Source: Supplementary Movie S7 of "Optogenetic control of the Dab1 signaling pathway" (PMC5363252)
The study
The authors built opto-Dab1, a fusion of mouse Dab1 (an adaptor protein in the Reelin pathway), the blue-light-sensitive oligomerising protein Cry2olig and a fluorescent protein. They test in cultured cells and neurons what switching it on with light does.

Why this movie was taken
It is an activation and relaxation experiment on one early-stage primary cortical neuron from an embryonic day 15 mouse, expressing opto-Dab1-mCherry and kept in B27-free medium beforehand. A small spot (about 1.7 µm across, white circle) is repeatedly lit with a 488 nm laser for a period, left unlit for about 20 min, then lit again. The circle is absent in the first frame and present in the last; it probably marks the lit periods. Left: confocal opto-Dab1-mCherry (red, 561 nm), showing where the fusion protein is. Right: bright field of the same cell. The printed clock runs from -245 s to 1730 s; the matching figure gives 5 s per frame. Scale bar 10 µm.

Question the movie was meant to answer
Do the cell's shape, edge behaviour or opto-Dab1 distribution differ between lit and unlit periods, and where in the cell?

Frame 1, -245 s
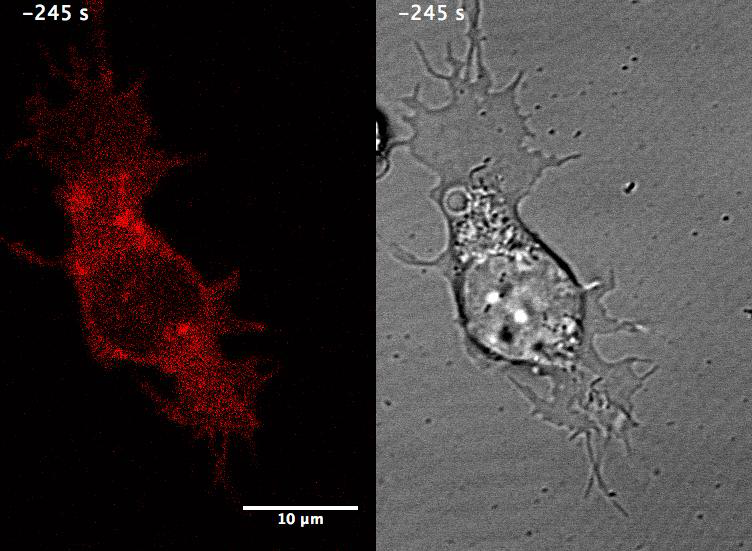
This young cortical neuron is still at an early, unpolarised-looking stage: a compact cell body with no clear axon, a broad, thin lamella fringed with filopodia at one end and a smaller, ragged one at the other. At such edges, actin polymerisation generally pushes the membrane out while retrograde flow and myosin pull it back.

In the normal pathway, Reelin clusters its receptors ApoER2 and VLDLR. Dab1 bound to their tails is brought together, Src-family kinases phosphorylate it, and it recruits effectors such as PI3K and Crk/CrkL-C3G that reach the cytoskeleton. Opto-Dab1 bypasses Reelin: blue light makes Cry2olig oligomerise, and the oligomers come apart slowly in the dark. The experiment asks whether local clustering alone changes the edge, and whether the effect relaxes and can be repeated. B27-free medium probably lowers background growth-factor signalling.

The cell appears to be at rest, before stimulation, with no spot marked; the 561 nm imaging light should not excite Cry2. Opto-Dab1 is mostly diffuse, extending into the filopodia and weaker over the nucleus. Its brighter patches beside the nucleus may be thicker cytoplasm or protein on membranes, so they need not be clusters. The thin lamella is dim, probably because it holds little volume. A single frame cannot show how active the edges are.

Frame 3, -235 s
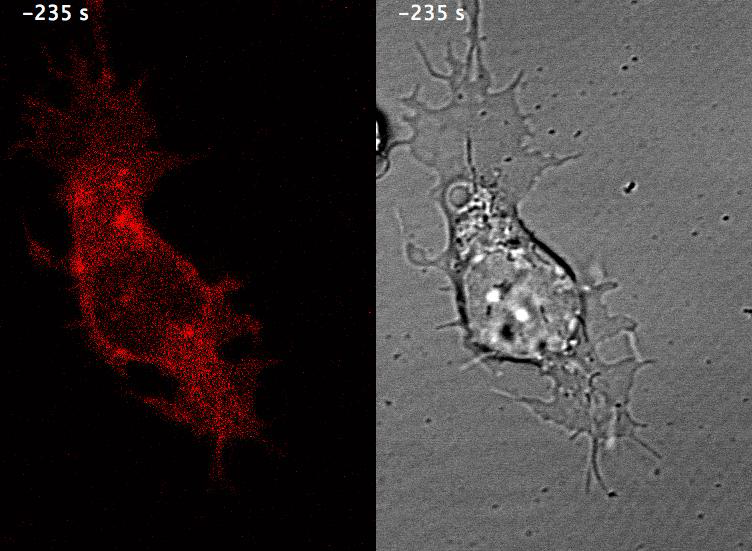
Before any spot is marked, the neuron is already remodelling its edges within 10 s, so "at rest" in my earlier note should mean only unstimulated. The activity is uneven. The broad lamella nearly keeps its outline, while the smaller end rearranges its filopodia and thin membrane folds, short spikes appear along the lower flank of the cell body, and the long side filopodium bends sharply. This probably reflects spontaneous actin turnover with lateral filopodial movement; some spikes may simply have swung into focus.

A slender rod, probably a mitochondrion, extends from the crowded organelles beside the nucleus into the broad lamella, its tip advancing roughly 2 µm between -240 and -235 s. That pace fits motor-driven transport along a microtubule, suggesting that microtubules reach into this lamella, though neither is labelled.

Opto-Dab1 shows no clear redistribution. Any light response must therefore exceed this lively baseline, which is quietest at the broad lamella.

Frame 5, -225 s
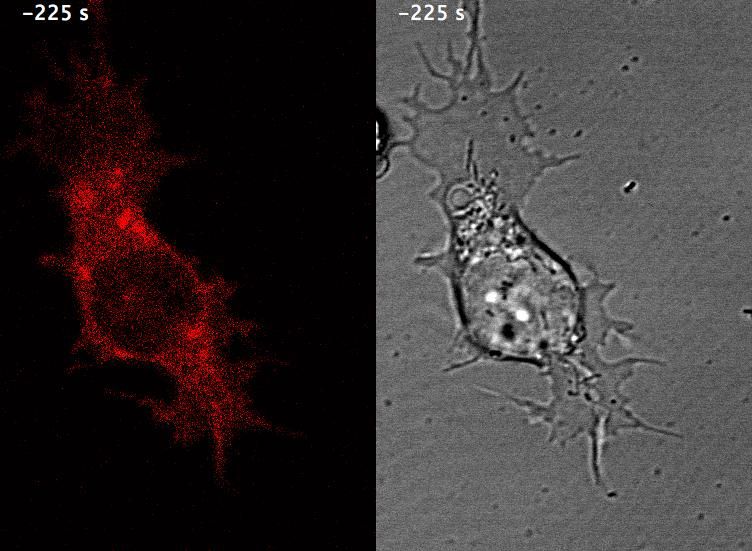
Still unstimulated, the neuron reshapes its thin protrusions within seconds while its broad lamella stays largely in place. The long side filopodium first folds back toward the cell body, closing a narrow loop of membrane by -230 s, and by -225 s only a short, broad spike remains at its base. Such a rapid collapse probably combines loss of adhesion with buckling or inward pulling of its actin bundle, although part of the loop could have left focus.

At the smaller end, two neighbouring filopodia come together into one thicker process, probably by zippering side by side, while another swings and lengthens; the membrane between the spikes on that flank draws in. Protrusion and withdrawal thus coexist here without light.

The presumed mitochondrion stops advancing, consistent with the pauses typical of motor-driven transport. Opto-Dab1 fills these protrusions as before; the lamella looks slightly dimmer and the patches beside the nucleus sharper, but a small focus change could explain this, so it is not evidence of clustering.

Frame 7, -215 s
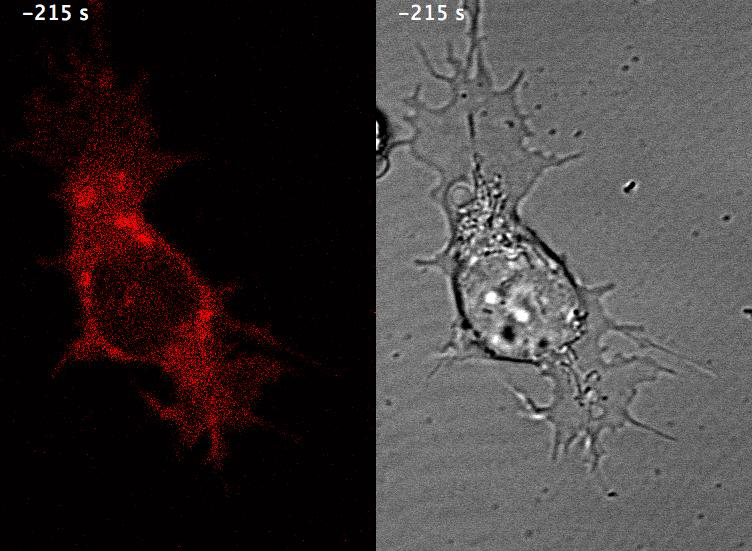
Still unstimulated, the neuron redistributes protrusion around its smaller end, gaining membrane on one flank while losing it elsewhere. On the flank beside the nucleus, a short folded spike opens within 5 s into a long, thin process. That seems too fast for actin polymerisation alone, so a folded filopodium is probably straightening or swinging into focus. On the opposite side, the short remnant of the side filopodium by the neck hardly changes. Next to the new process, a thin veil containing diffuse opto-Dab1 spreads between neighbouring spikes, while the thick terminal process and the filopodium on the opposite flank shorten. A small web also widens at the lower corner of the cell body.

The presumed mitochondrion resumes its advance, its tip moving roughly 2 µm further into the broad lamella, which supports stop-and-go microtubule transport.

The opto-Dab1 patch beside the nucleus near the smaller end shifts slightly along the cell margin, near mobile granules. It may follow organelles or local thickness, so it is not evidence of light-type clustering. The broad lamella again largely keeps its outline.

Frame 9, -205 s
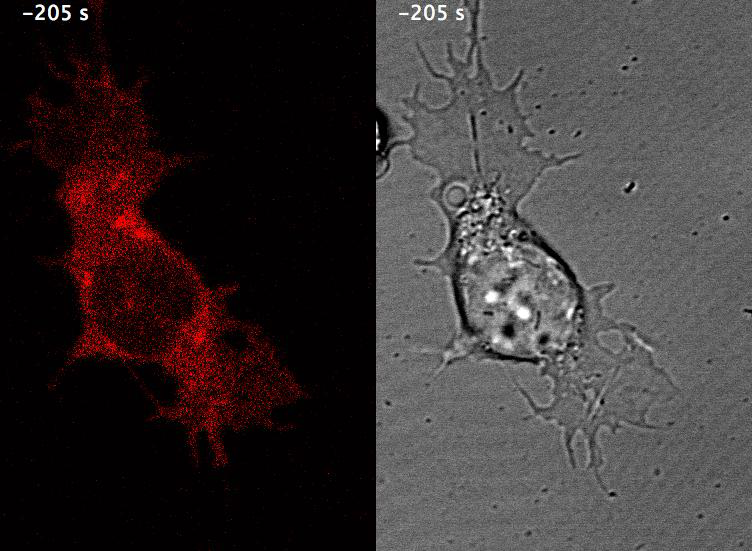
The unstimulated neuron turns the spiky flank of its smaller end into a continuous thin lamella within 10 s. Membrane fills the space between the side filopodia, and the long one swings toward the cell's tail and merges into the new margin, leaving a cell-free window enclosed near the cell body. Branched-actin growth using filopodia as ribs, as in growth-cone veils, probably contributes. Part of this speed, though, may come from floating membrane folding down or settling into focus. Fine ridges crossing the sheet could be former filopodial bundles or folds.

Diffuse opto-Dab1 fills the veil but not the window, so its spread follows cytoplasm. The patch beside the nucleus shifts toward the smaller end, still without clear clustering.

The presumed mitochondrion looks longer, reaching back to the organelles, but its tip hardly advances. Sharper filopodia at the broad lamella suggest a focus shift, so this is not clear growth. That lamella largely holds its outline.

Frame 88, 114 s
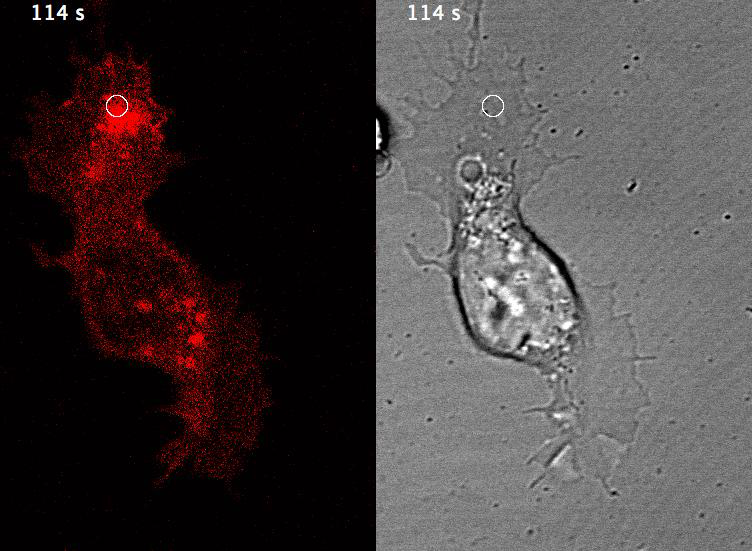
The neuron now holds opto-Dab1 in a dense patch at the lit spot in its broad lamella, previously one of its dimmest regions. Blue light probably oligomerises Cry2olig there, slowing its diffusion, so the spot traps arriving protein. Local signal starts rising within about 10 s of the marker appearing at 3 s, doubles by 24 s and is over fourfold by 114 s. Whole-cell signal stays nearly constant, so protein is being redistributed rather than noticeably bleached. The patch extends mostly toward the cell body, perhaps because supply arrives from there or retrograde flow carries clusters inward.

The leading edge beyond the spot advances 2-3 µm by about 105 s, first on the flank nearest the patch, and then begins to fall back. The vacuole and organelles lie about 2.6 µm closer to the lamella, mostly from the first minute of light. They and the tail jump between 0 and 3 s, however, so a short recording pause may hide when this began.

Puncta over and beside the nucleus formed in the dark from roughly -150 s, and the web at the opposite corner had withdrawn by about -170 s. Neither can be credited to the spot. Timing supports a local light effect, but causation is unproven.

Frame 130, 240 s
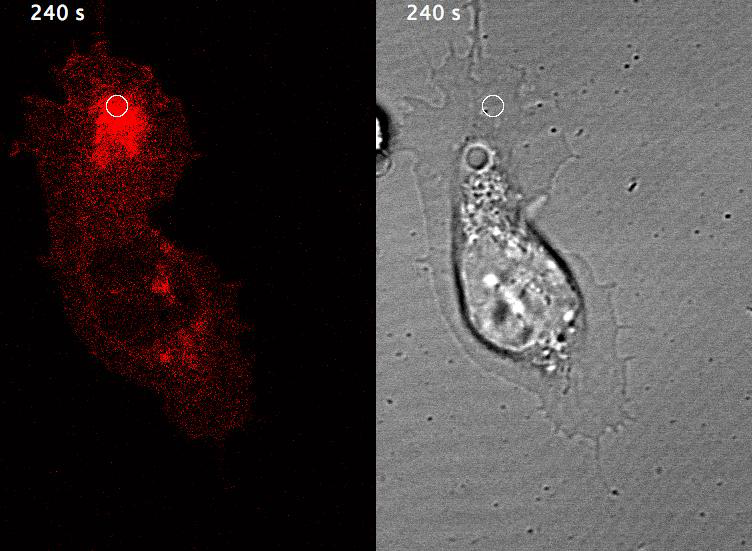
The neuron continues to accumulate opto-Dab1 at the lit spot while gathering itself toward that end. The dense patch roughly doubles in area and now reaches about 5 µm from the spot toward the cell body, forking at its rear; its rear boundary has moved at little over 1 µm/min. This supports supply from that side or retrograde transport of clusters, and repeated light probably keeps renewing the oligomers. Whole-cell signal holds nearly steady while the tail and perinuclear cytoplasm dim, so the spot is drawing down a shared pool. Puncta over the nuclear region condense to a small group.

The leading edge pulses: it retreats about 2 µm to near its original margin by 150 s, then advances again to roughly 2 µm beyond it. Thin membrane also fills the bays beside the broad lamella and forms a nearly continuous veil along the cell body, where the side filopodium has gone. The vacuole moves about 1 µm further toward the spot. Meanwhile the tail withdraws, mostly before about 200 s, and exchanges its spikes for a smoother lamella, reaching a smaller area than at any time before light. This suggests whole-cell reorganisation, probably Dab1-driven actin remodelling plus contraction, though spontaneous change remains possible.

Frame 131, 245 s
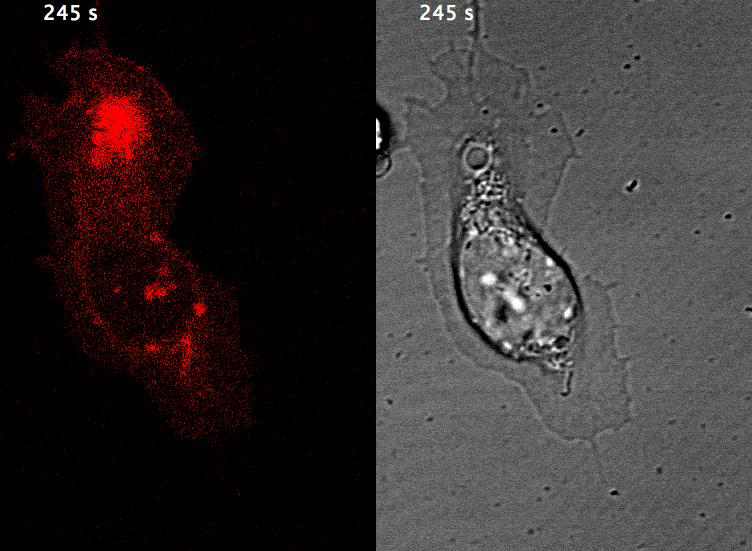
The lit period probably ends here, since the spot marker is gone, yet the neuron keeps its dense opto-Dab1 patch in the broad lamella. Retention fits slow dark reversal of Cry2olig (a half-life of many minutes in other work), so 5 s without blue light should leave most oligomers intact. The patch becomes rounder and its rear fork fills in, perhaps because clusters are rearranging.

The focal plane or image settings also seem to change at this switch. The sharper nuclear outline and puncta, including a streak near a rod-like organelle by the tail, therefore need not mean new clustering.

Thin membrane now rounds off the lamella's flank and fills the notch toward the cell body, where the blunt process disappears. It may have flattened into this veil or left focus. The vacuole and tail margin hold position, so the stretched, lamella-rich shape has not begun to relax. This frame is the starting point for judging recovery in the dark.

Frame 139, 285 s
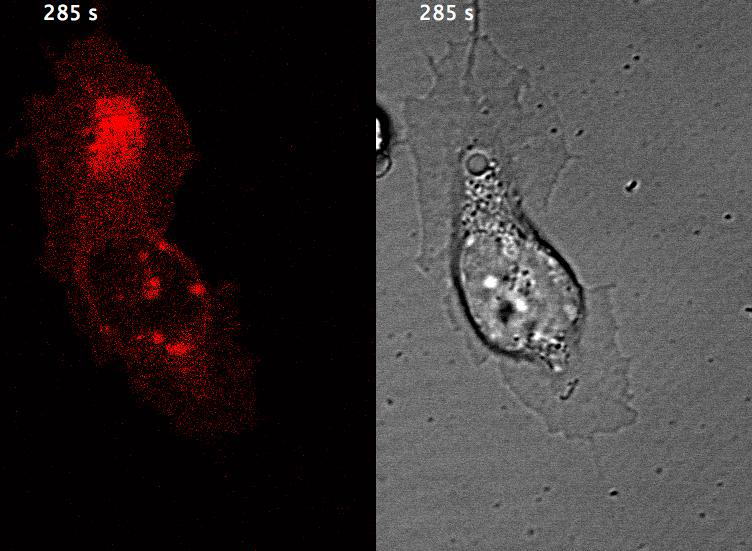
Forty seconds after the spot marker disappeared, the neuron still holds nearly all of its opto-Dab1 patch, so the clusters outlast blue light, as expected for slowly reversing Cry2olig. The patch keeps its share of the cell's signal but slides rearward: the lit spot itself dims by about a fifth, while the rear boundary and centre move roughly half to one micrometre toward the cell body. Clusters may be drifting inward now that light no longer renews them at the spot. Part of the shift falls at a small focus change near 265-270 s, so its speed is uncertain. Puncta over the nucleus and near the tail also persist. The streak near the tail condenses into compact spots within seconds, so it was probably a mobile aggregate or organelle-associated protein.

Shape responds unevenly. The thin veil along the cell body's flank, continuous at 245 s, has drawn in by 280-285 s, leaving a small spike where the remaining lamella ends. The vacuole sits roughly half a micrometre nearer the cell body, a small reversal of its earlier advance. Yet the leading margin edges forward slightly and the tail lamella holds its place. This may be early, partial relaxation, but the changes lie within the neuron's lively baseline.

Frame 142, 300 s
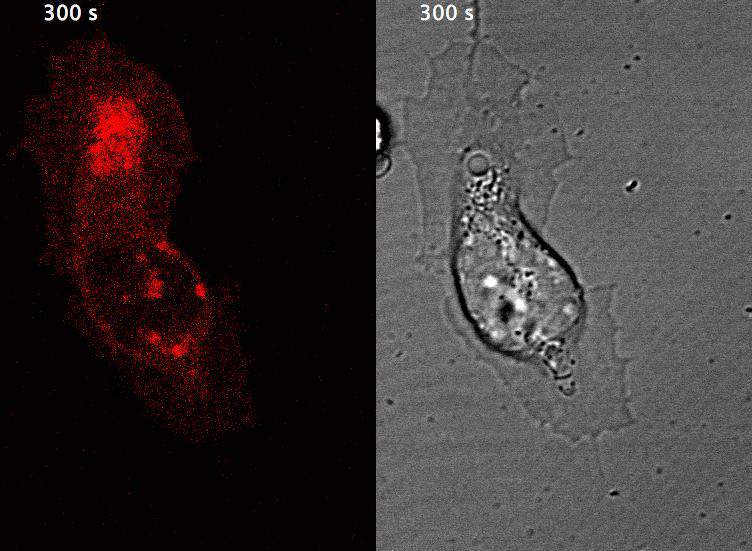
Opto-Dab1 stays clustered about a minute into the dark, while the neuron begins moving organelles into its unlit tail. The patch in the broad lamella keeps its share of the cell's opto-Dab1 and nearly the same outline, although the former spot continues to dim slightly relative to the patch's rear. The protein is therefore shifting within the patch rather than leaving it, which fits slow Cry2olig reversal with clusters carried slowly inward. The main puncta also persist.

At the tail, granules advance from beside the nucleus into the thin lamella. The isolated rod, probably a mitochondrion, bends and curls within 5-10 s, and by 295-300 s the granules form a nearly continuous string with it. Microtubule transport is likely, though cytoplasmic flow or a focus shift could contribute. The large opto-Dab1 punctum at the cell body's base does not follow the string, so it is probably not carried on these organelles.

The vacuole holds position and both lamellae change only slightly, so the shape shows no clear further relaxation.

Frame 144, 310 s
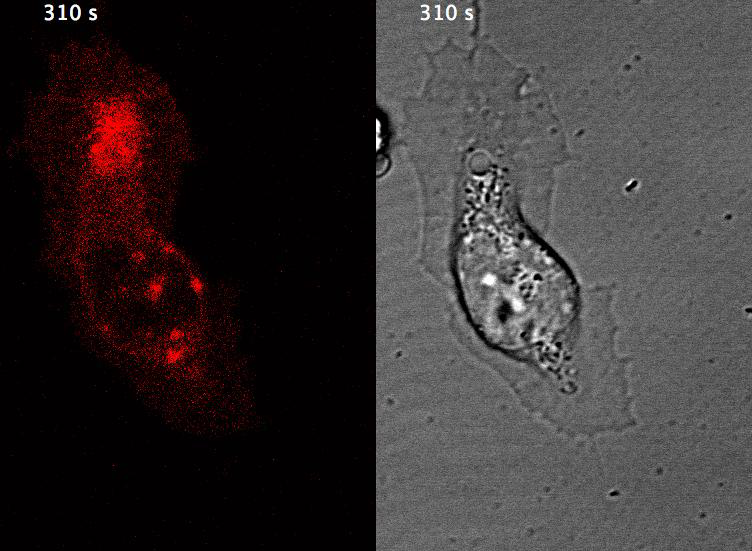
The neuron keeps its opto-Dab1 store in the broad lamella just over a minute into the dark: the patch stays in place without clear shrinkage, which still fits slow Cry2olig reversal. A matching loss of shape is also not evident, since the vacuole and tail margin barely move.

The smaller puncta are more mobile. At the base of the cell body, one disappears from beside the large punctum by 305 s while another appears nearer the cell's flank, leaving a stacked pair at 310 s. A single aggregate may have moved, or two may have changed focus. The punctum over the nucleus looks more compact, but another on the opposite margin only flickers.

In the tail, the granule string briefly separates from its tip at 305 s and rejoins by 310 s, where the former rod now looks like a small ring. The presumed mitochondrion has probably curled up or turned end-on. A small ruffle-like fold forms near the notch in the broad lamella, indicating that its edge remains active, within baseline.

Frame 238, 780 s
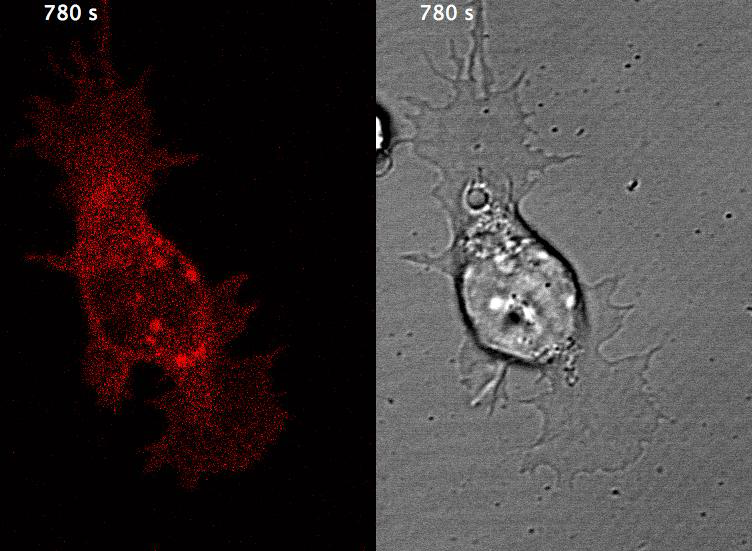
Over about nine minutes in the dark, the neuron releases its light-induced opto-Dab1 store and reverses its change of shape, but not at once. Its leading edge first keeps advancing, to 3-4 µm beyond the original margin at 350-395 s, then pulses repeatedly and settles back by about 645 s. The patch's excess opto-Dab1 falls by half about 4 min after light and reaches the pre-light level near 690 s, so the last pulses still overlap a residual patch. This fits oligomers dissociating and Dab1-driven branched-actin growth waning together. A faint concentration remains beside the vacuole; it could be clusters carried rearward or simply thicker cytoplasm. Compact puncta around the nucleus persist, but such puncta were there before any light, so they do not show incomplete disassembly.

The broad lamella has lost its side veils and regained deep bays and filopodia. The vacuole and organelles have moved back roughly 3 µm toward the nucleus, and the tail, smallest near 340 s, has about doubled in area. The tail stays lively: between 765 and 780 s its flank breaks from a smooth sheet into spikes. This coupled reversal strengthens the case for a light effect, but repetition must test it.

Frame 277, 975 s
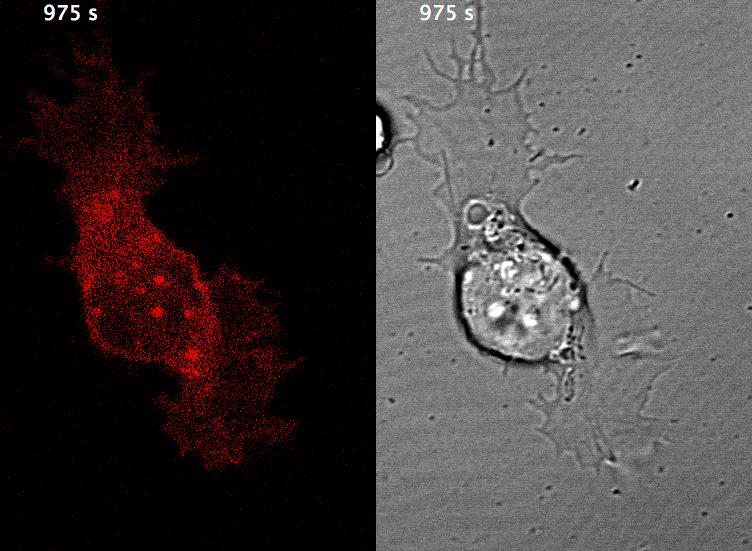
Nine to twelve minutes into the dark, the neuron shifts its edge activity toward the tail. Its separate flank spikes have become a broad opto-Dab1-filled veil joining the tail lamella, while the web at the cell body's opposite lower corner has withdrawn, so this is redistribution rather than uniform growth. Branched-actin assembly probably builds the veil.

At the tail tip, an upright membrane fold lengthens until about 955 s, then shrinks, while the smooth flank margin breaks into notches and spikes. A nearby filopodium swings outward and joins the veil, and the long filopodium on the other flank folds against the neck. The broad lamella largely keeps its outline.

No dense opto-Dab1 patch re-forms there. The faint concentration follows the vacuole, which has moved another 1-2 µm toward the nucleus, favouring thicker cytoplasm over surviving clusters, though carried oligomers remain possible. Puncta over and beside the nucleus persist, much as before the first illumination, so they are probably a standing feature of this cell rather than remnants of the lit-spot store. Their presence does not hold the lamella-directed shape.

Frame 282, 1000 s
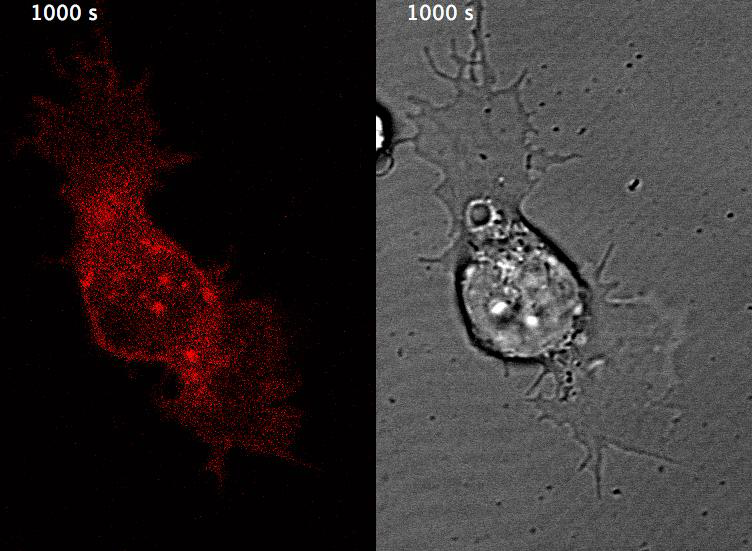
Still in the dark, the neuron keeps remodelling its tail, now trading a short, spiky margin for a broad sheet with long filopodia. From 980 s the tip narrows and pushes out, then by 1000 s resolves into two thin spikes, one reaching roughly 2 µm beyond the old margin. Meanwhile, folds along the outer flank flatten into a smoother opto-Dab1-filled veil, while the sheet draws back near the cell body and leaves filopodia standing. Actin bundling at the tip and branched growth along the flank probably coexist, although unfolding may explain the fastest changes.

In the broad lamella, a dark granule drifts steadily about 1 µm toward the cell body while nearby background specks stay fixed. That pace fits actin retrograde flow if the granule is coupled to the network, so this quiet edge may be turning over beneath a stable outline.

The vacuole pauses, and opto-Dab1 forms no new patch; the main puncta over the nucleus and at the cell-body base persist. Shape recovery toward the nucleus has therefore levelled off, while tail activity continues without fresh stimulation.

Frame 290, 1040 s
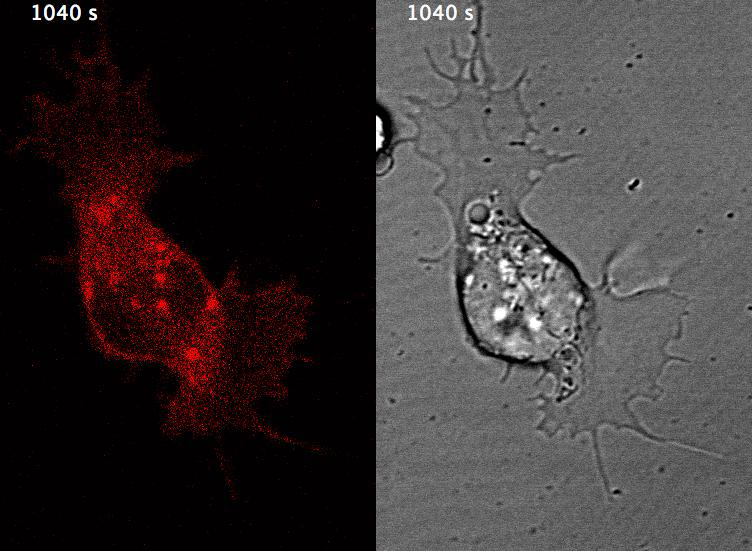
Still in the dark, the neuron moves its tail lamella sideways, spreading along the flank nearest the cell body while withdrawing from the tip. By 1015–1025 s a diffuse opto-Dab1-filled veil has engulfed the flank spikes and reached about 2 µm past its former margin. By 1035–1040 s its upper edge has thickened into a curled, ruffle-like fold and the outer margin has become notched, suggesting poorly attached membrane lifting back. The sheet between the two tail filopodia recedes meanwhile, exposing more of their shafts. The lower one's tip hardly moves, so its extra length comes mainly from that withdrawal; the other reaches farther out, partly in a jump by 1005 s that suggests swinging or unfolding. Actin bundles thus outlast the lamella around them.

In the broad lamella the dark granule nearly stops, weakening my retrograde-flow reading. The vacuole holds position and no opto-Dab1 patch re-forms, so this protrusion cycle needs no visible local clustering.

